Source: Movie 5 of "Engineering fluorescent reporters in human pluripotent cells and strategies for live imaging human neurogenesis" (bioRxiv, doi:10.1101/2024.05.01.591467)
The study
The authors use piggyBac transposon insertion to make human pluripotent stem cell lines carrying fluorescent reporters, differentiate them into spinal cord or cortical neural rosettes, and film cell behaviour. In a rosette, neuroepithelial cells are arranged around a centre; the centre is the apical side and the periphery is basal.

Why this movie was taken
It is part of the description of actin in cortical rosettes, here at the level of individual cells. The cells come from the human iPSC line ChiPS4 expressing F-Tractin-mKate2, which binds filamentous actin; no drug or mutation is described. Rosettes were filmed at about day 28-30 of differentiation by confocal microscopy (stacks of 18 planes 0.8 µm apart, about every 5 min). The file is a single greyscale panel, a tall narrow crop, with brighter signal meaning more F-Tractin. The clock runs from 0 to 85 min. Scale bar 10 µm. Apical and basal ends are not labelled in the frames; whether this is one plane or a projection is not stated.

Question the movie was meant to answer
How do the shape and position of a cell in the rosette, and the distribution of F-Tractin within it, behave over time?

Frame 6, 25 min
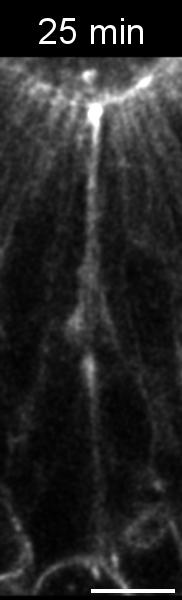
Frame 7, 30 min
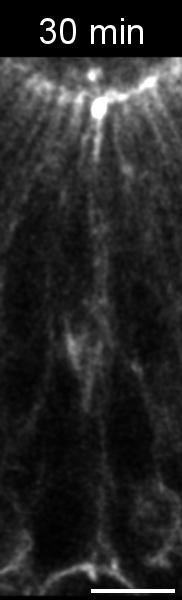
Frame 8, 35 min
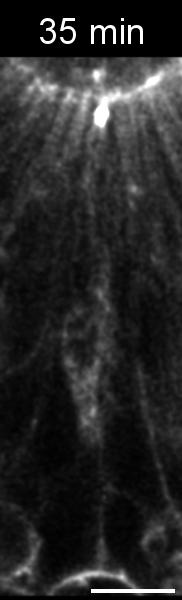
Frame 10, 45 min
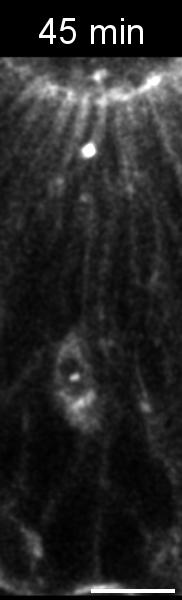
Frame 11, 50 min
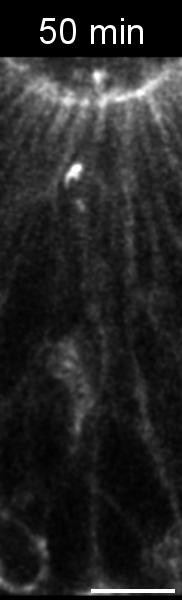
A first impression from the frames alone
Detaching endfoot takes a compact F-actin knob with it, and the knob withdraws in steps and fades. Seen: F-Tractin gathers in one endfoot at 20-35 min. It leaves the surface by 40 min as a near-spherical knob, the brightest object in the field. By eye it then moves basally about 2.5, 1.6, 2.5, 0.5 and 5 µm over successive 5 min intervals. It becomes hooked at 50-55 min, breaks into a small bright piece with diffuse flanks at 60 min, and is not distinct at 65 min. Known: in chick spinal cord, actomyosin constricts an abscission site and actin is later lost from the retracting tip. Inference: a human cortical cell delaminates by a related programme, but here a discrete actin mass outlasts release by at least 20 min. That could be the recoiled constriction ring, the whole endfoot with its junctional actin, or a contractile tip. The pause and jump suggest pulsed contraction or snagging between neighbours.

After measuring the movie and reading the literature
An actin knob leaves the surface and fades
In one human cortical rosette cell, a bright ball of actin gathers where the cell holds the inner surface, comes free, and moves about 9 µm away over 20 minutes while shrinking and dimming, an event the source paper already shows as transient actin enrichment at the tip of a delaminating cell.

First, what failed. The withdrawal reading needs the free knob to be joined to the cell. A best-path test found the process between endfoot and soma at 5 of 5 time points before release (first by mean contrast among 22-23 paths), but at 0 of 5 afterwards: ranks 3/23, 8/22, 10/20, 5/21 and 14/20. A thin, actin-poor or out-of-plane link would be missed, so a detached fragment is neither shown nor excluded. No repeat was found in 0 of 5 other movies.

What is seen, in one cell, is clear. F-Tractin at the endfoot rises two- to threefold between 0-10 and 25-35 min, and the attachment mostly sits 1.2-1.8 µm basal of its neighbours' apical line; the dent is gone from 40 min. A nearly round mass, 2.2 x 1.9 µm, is then 4.5 µm below the surface. It reaches 6.0, 8.0, 8.9 and 13.3 µm in successive frames, with steps of 2.3 (from 35 min), 2.0, 3.1, 0.4 and 5.1 µm. The first reader's estimates were good. Background-subtracted signal falls 55% in 20 min and area from 3.3 to 0.8 µm2, while a lumen spot stays within about 10% of its mean. Early clipping means the true loss may be larger. Disappearance by 65 min may be loss or exit from the plane. Breaking apart is not established, since a separate spot and strand already lie basal at 45-55 min.

The likeliest biology is ordinary delamination, with apical actin held briefly at the withdrawing tip (about 65%). Contraction, the nature of the mass and neuronal fate are untested. A detached fragment and a dying cell are each about 15%; the soma becomes irregular and shows two masses at 65-70 min, though a nucleus-like oval at 40 min and a basal strand to about 55 min speak against death. Pulsing or snagging cannot be read from five intervals.

The source paper already carries the core: Figure 4D shows this same cell at 20, 40 and 55 min with arrowheads on the endfoot, the free ball and the hooked remnant, called transient enrichment at the delaminating tip, 9 cells in 30 rosettes. Figures S2 and S3 do not show it. Nearest in the literature, chick F-tractin accumulates at the abscission site and is rapidly lost from the withdrawing process (PMC5653239). What remains is persistence for at least 20 min in one human cortical cell, possibly within the chick study's sampling.

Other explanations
(1) Detached endfoot fragment, vesicle or debris moving between cells, about 15% (raised). For: no measurable link at 40-60 min. Against: originates at the attached endfoot and moves in the direction of the soma; a small strand basal to it at 45-55 min is seen by eye but does not form a path above controls. (2) Dying or degenerating cell, about 15%. For: soma becomes bright and irregular, two masses at 65-70 min, faint remnants later. Against: an oval excluding signal, nucleus-like, at 40 min; basal strand visible to about 55 min; authors class it as delamination. No death marker. (3) Another structure or focus effect, about 5%. Against: general sharpness and brightness stay similar. Bleaching is rejected for 40-60 min. Whole endfoot versus constriction ring are variants of the best explanation that this label cannot separate.

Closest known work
Nearest: PMC5653239 (Kasioulis 2017, passages opened), chick spinal cord: F-tractin accumulates at the abscission site and is then 'rapidly lost from the withdrawing cell-process'. Same: gain before release, loss after. Differs: chick spinal cord; imaging every 10 min, quantified every 30 min. Left as new: only that in 1 human cortical cell a compact mass is still distinct 20 min after first seen free; within the chick sampling this may not be a difference. PMC7252506 (passages opened): a retained Arl13b particle stays at the tip of the withdrawing process; ciliary, not actin. PMC7892903 (review, passages opened): abscission that leaves the cilium behind not reported in mouse brain. PMC6592889 (Lzts1, passages opened): mouse cortex, apical constriction and process retraction; no actin knob in those passages. Das and Storey 2014 not opened, known only as cited by others.

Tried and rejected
Link between free knob and soma: negative at 40-60 min, with the positive control passed at 15-35 min. Bleaching and global intensity change: rejected. Drift: depth measured against the neighbouring apical line in each frame. Automatic centroids for frames 3-8 in a check were masked by a fixed row cut and not used. First Movie 4 detector run had a wrong pixel size; rerun at 88 px = 20 µm with Movie 5 as positive control; candidates inspected and not accepted. Pulsed withdrawal: too few intervals. Not possible here: z-stack, membrane, junction, myosin, fate or death markers, the authors' other eight cells.

